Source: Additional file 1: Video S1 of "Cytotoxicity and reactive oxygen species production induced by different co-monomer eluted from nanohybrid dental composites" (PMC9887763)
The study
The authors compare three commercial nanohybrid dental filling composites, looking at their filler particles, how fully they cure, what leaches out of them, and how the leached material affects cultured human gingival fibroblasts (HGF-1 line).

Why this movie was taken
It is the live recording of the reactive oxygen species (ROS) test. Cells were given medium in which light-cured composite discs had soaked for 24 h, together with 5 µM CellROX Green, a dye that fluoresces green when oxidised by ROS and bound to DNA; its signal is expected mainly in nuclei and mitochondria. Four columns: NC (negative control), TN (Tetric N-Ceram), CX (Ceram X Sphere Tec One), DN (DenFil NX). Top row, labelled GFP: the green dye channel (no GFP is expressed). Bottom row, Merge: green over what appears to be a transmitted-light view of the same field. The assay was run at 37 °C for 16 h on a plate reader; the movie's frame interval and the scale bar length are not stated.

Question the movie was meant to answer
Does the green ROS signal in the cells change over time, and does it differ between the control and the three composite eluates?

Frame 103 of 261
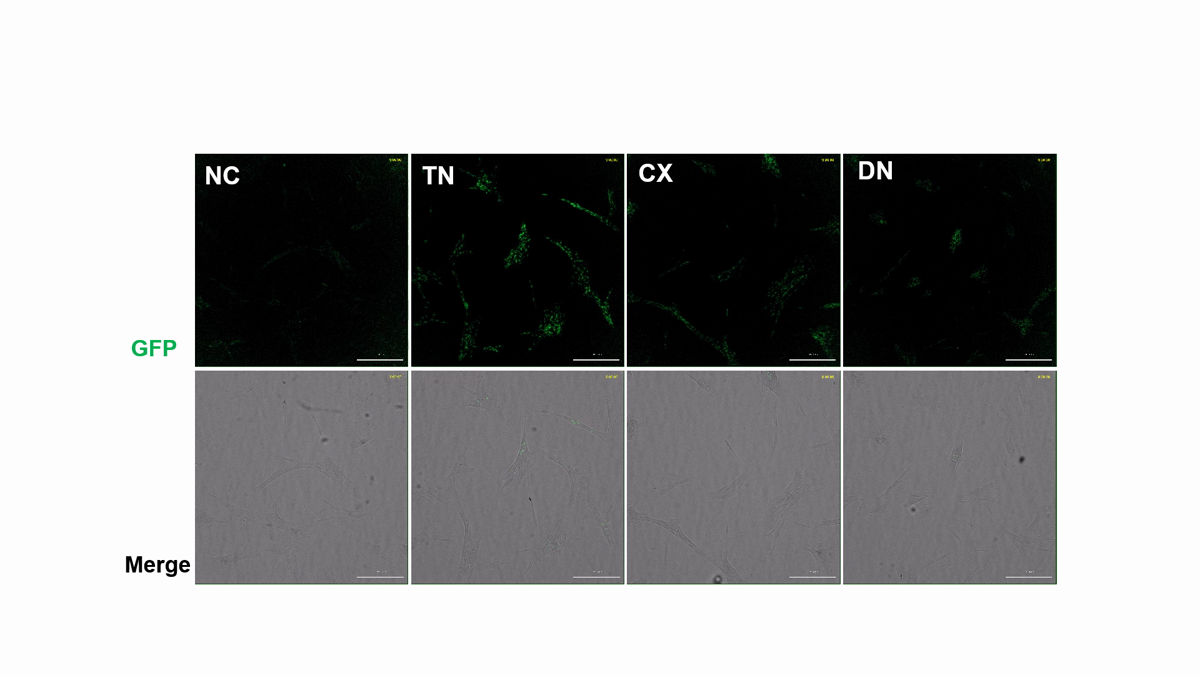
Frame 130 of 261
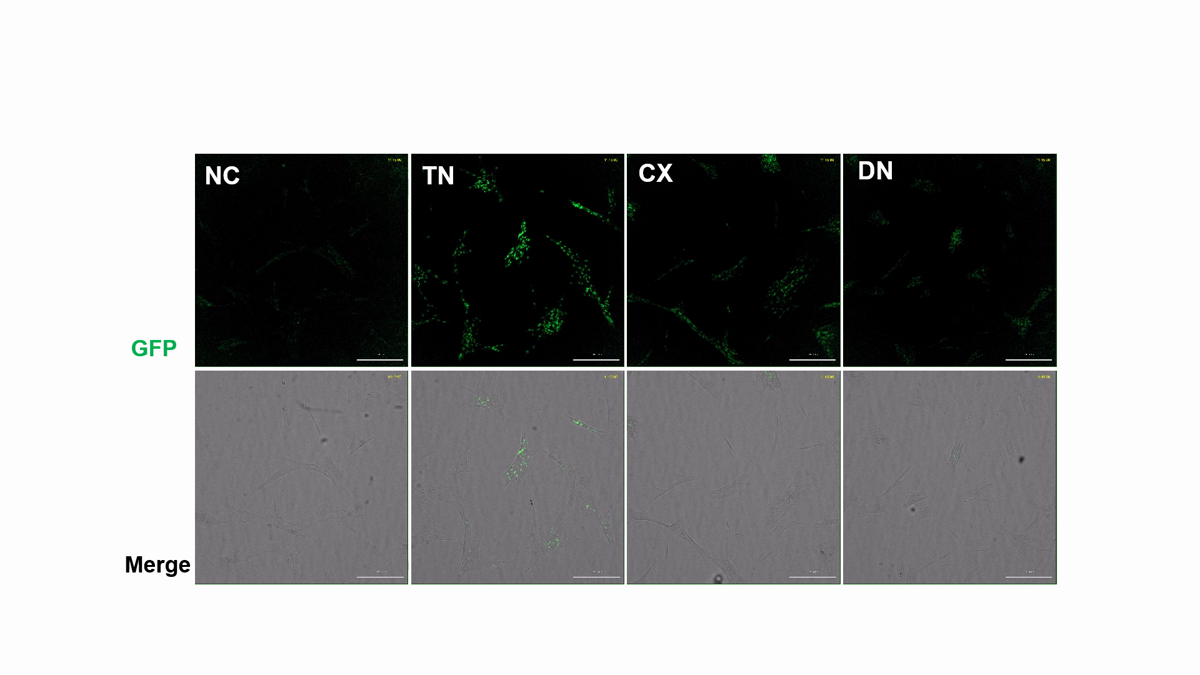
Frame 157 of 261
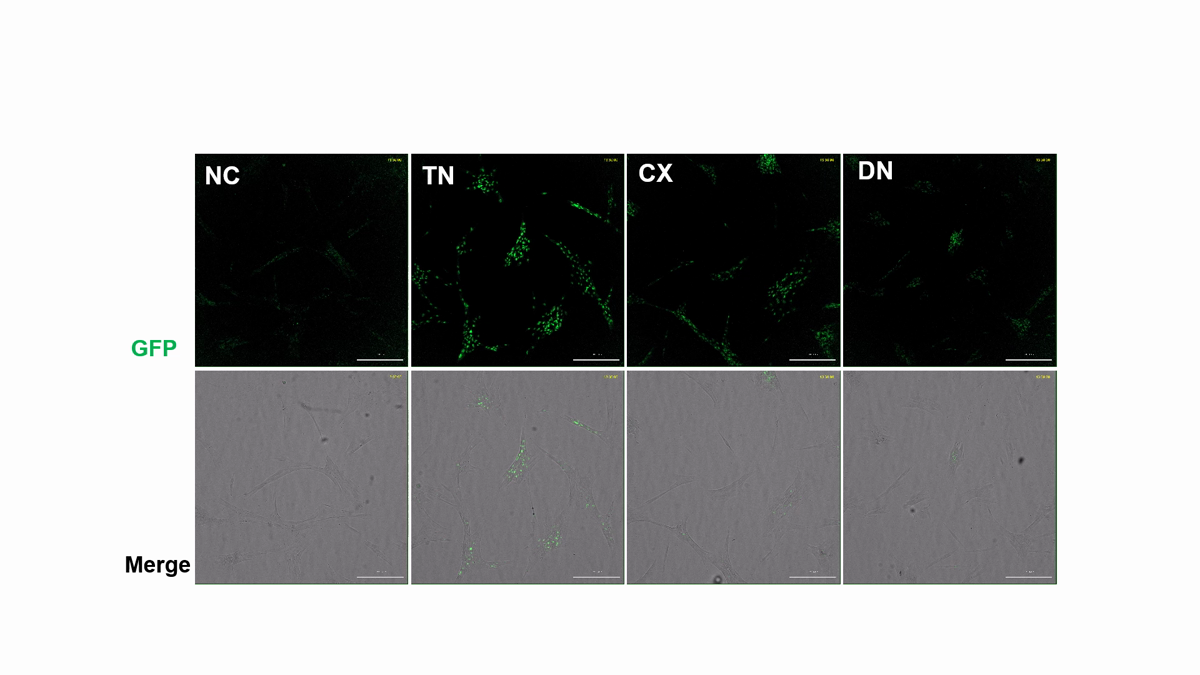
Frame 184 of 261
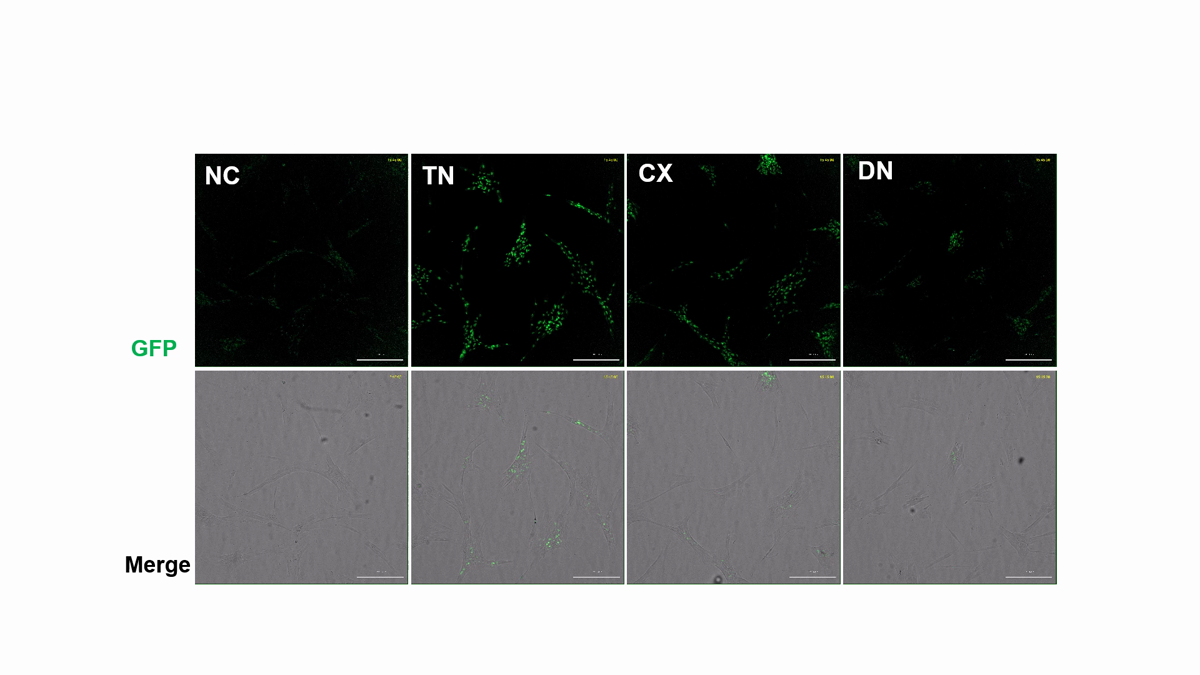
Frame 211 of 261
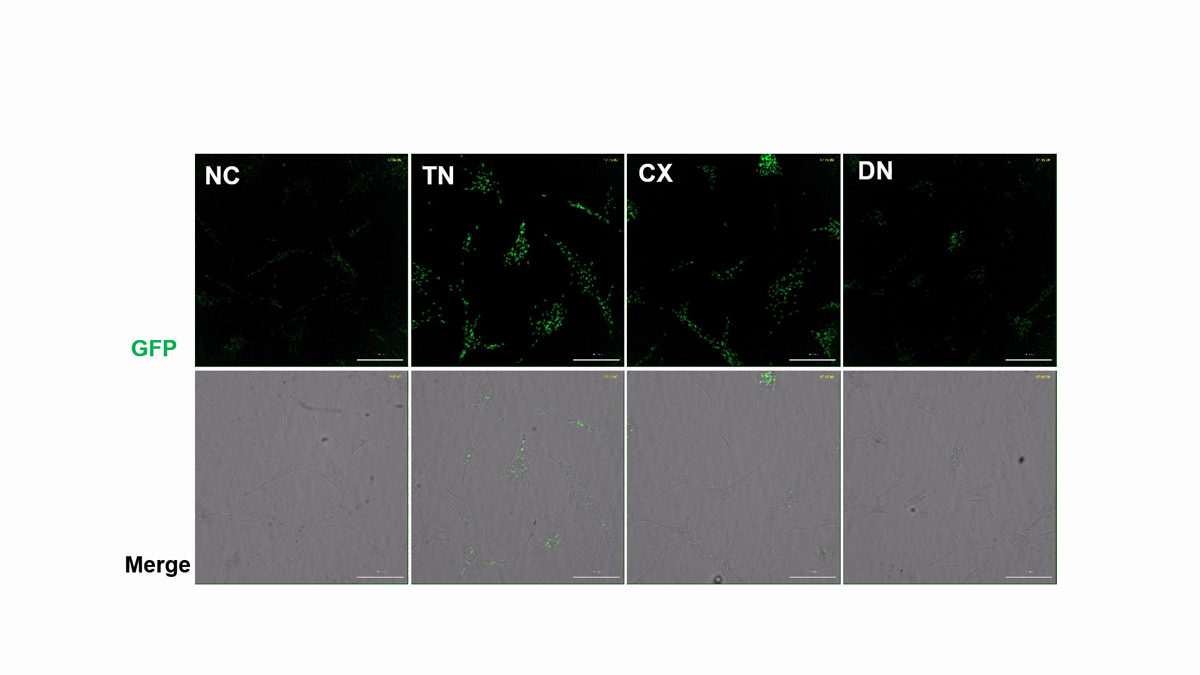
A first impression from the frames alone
Oxidised CellROX condenses from fine grains into coarse, persistent puncta and never visibly fills nuclei. Seen: fine grains give way to coarser, separated spots, clearest in TN from about frames 103 to 130, then in CX, and weakly in DN and the control. The spots keep roughly the same territory in each cell, and no cell shows a filled nucleus late in the run. Known: oxidised CellROX Green binds DNA and is expected in nuclei and mitochondria. Inference: the late signal may come from dye trapped in lysosomes or autophagosomes, or from fragmented, swollen mitochondria. If so, late brightness partly measures organelle handling of dye rather than ROS. Because untreated cells also do this, illumination or dye ageing is a plausible shared cause.

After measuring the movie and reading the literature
ROS dye pattern breaks into separated spots
In gum fibroblasts exposed to material leached from dental fillings, a green oxidative-stress dye goes from a crowded grainy pattern to well-separated spots in 21 of 33 cell areas measured (2 of 17 in the much dimmer control), but the spots do not measurably enlarge and what they are was not tested.

The spots cannot be identified: the movie has no organelle marker, nuclear stain, unstained well or replicate field. What can be tested is the pattern.

Gum fibroblasts loaded with CellROX Green change from crowded fine grains to separated bright spots. Counted automatically, contrast rises with no overlap between mid-run and late values in 7 of 9 TN, 7 of 11 CX and 7 of 13 DN cell areas, 21 of 33 treated in all; 12 do not separate, and in three of those it falls. In the control only 2 of 17 separate, but nearly all are too dim to judge. The first reader's statement that untreated cells do the same is therefore not established, nor is a difference from treated cells.

Dimming alone does not explain it: late images scaled to mid-run brightness keep their higher contrast, and several DN areas gain contrast while losing brightness. The paper's still figure shows the same change in TN and CX. Bright-field sharpness is flat from about frame 107 in TN and CX, though it drifts in DN and rises earlier, so flattening or focus may contribute.

'Coarse' is not supported. Spot width stays near 2 pixels, the limit of the file; counts rise in two TN cells, dip slightly in a third and fall in one CX cell. Grains are visible by frame 31 when the display is normalised. 'Persistent' holds for territory, not for single spots. No late nucleus is seen filled, but one rounded DN cell is a smooth nucleus- or body-sized blob at frames 22-46, and my void test could not detect planted voids, so exclusion from nuclei is untested.

Biologically, amount and pattern separate: TN total signal is flat after about frame 131 while its contrast keeps rising. The authors tabulate a TN area plateau and a DN dip but plot only intensity and area.

Fragmented or swollen mitochondria and dye in lysosomes both fit. HEMA induces autophagic vesicles in these cells, TEGDMA damages mitochondria (PMC4591481); MitoBlue moves to lysosomes without treatment (PMC7044336). These are precedents, not tests. CX, with no HEMA detected, changes like TN, and non-toxic DN also changes, which weakens a simple HEMA or toxicity account. Light or dye ageing remains open. I rate the pattern partly confirmed and its cause undecided: a caution for long CellROX recordings, of modest interest.

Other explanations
1. Brightness, display, background processing or compression only (about 0.15). For: NC and early DN are dim and blocky; rescaling did not re-encode the video. Against: a check rescaling; contrast rises as DN brightness falls; visible in stills.
2. Focus, cell flattening or spreading (about 0.15). For: sharpness rises before frame 107 and drifts in DN; the rounded DN cell spreads as its blob resolves. Against: flat in TN and CX from about 107 to 212 while contrast climbs.
3. Autofluorescent granules or leached/particulate material taken up (about 0.10). For: no unstained control is described. Against: control cells also show green cell-shaped signal, which fits dye but does not exclude autofluorescence.
4. Light exposure or dye ageing is a possible trigger of the best explanation, not exclusive with it. For: DN changes too. Against the first reader's argument: 'untreated cells also do this' rests on 2 of 17 dim control areas. Untested.

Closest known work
Nearest opened: PMC7044336 (passages), MitoBlue moves from mitochondria to lysosomal puncta over 3-24 h in untreated cells. Same: live dye pattern becomes vesicle-like with time. Differs: other dye, co-markers, not a ROS probe. Left as new: only the description, for CellROX Green in gingival fibroblasts with composite eluates, that spot contrast rises while TN total signal is flat; the mechanism is not new and not shown.
PMC4591481 (opened in passages): HEMA but not TEGDMA induces autophagy in human gingival fibroblasts; same cell type and monomers; fixed EM and blots, 24-72 h, no CellROX.
PMC10927726 (opened in passages): CellROX Green in sperm nuclei after peroxide; opposite localisation.
PMC13407569 (opened in passages): CellROX Green plate-reader method, repeats nuclear/mitochondrial expectation.
PMC4448498 (opened in passages): far-red mitochondrial dyes used with light to trigger mitophagy; bears on the light rival.
PMC9313378 (not opened, abstract): cyanine dyes with mitochondria-to-lysosome selectivity switch.

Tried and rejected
Coarsening by FWHM, autocorrelation width, coarse-to-fine power, neighbour distance: no consistent increase (CX broad spacing alone rose, 3.0 to 4.0 px). Nuclear-void test: negative, then shown powerless by planted voids. Bright-field counterpart of spots: red-channel granules match green spots in bright TN/CX cells at the same 1-px offset as the green overlay, but not in dim NC/DN star cells; green bleed could explain it. 'Control also does it': only 2 of 17 areas, low signal-to-noise. Timestamps unreadable, so no conversion to exact hours. A check returned nothing; rerun as a check. Printouts of checks were cut off at the end.

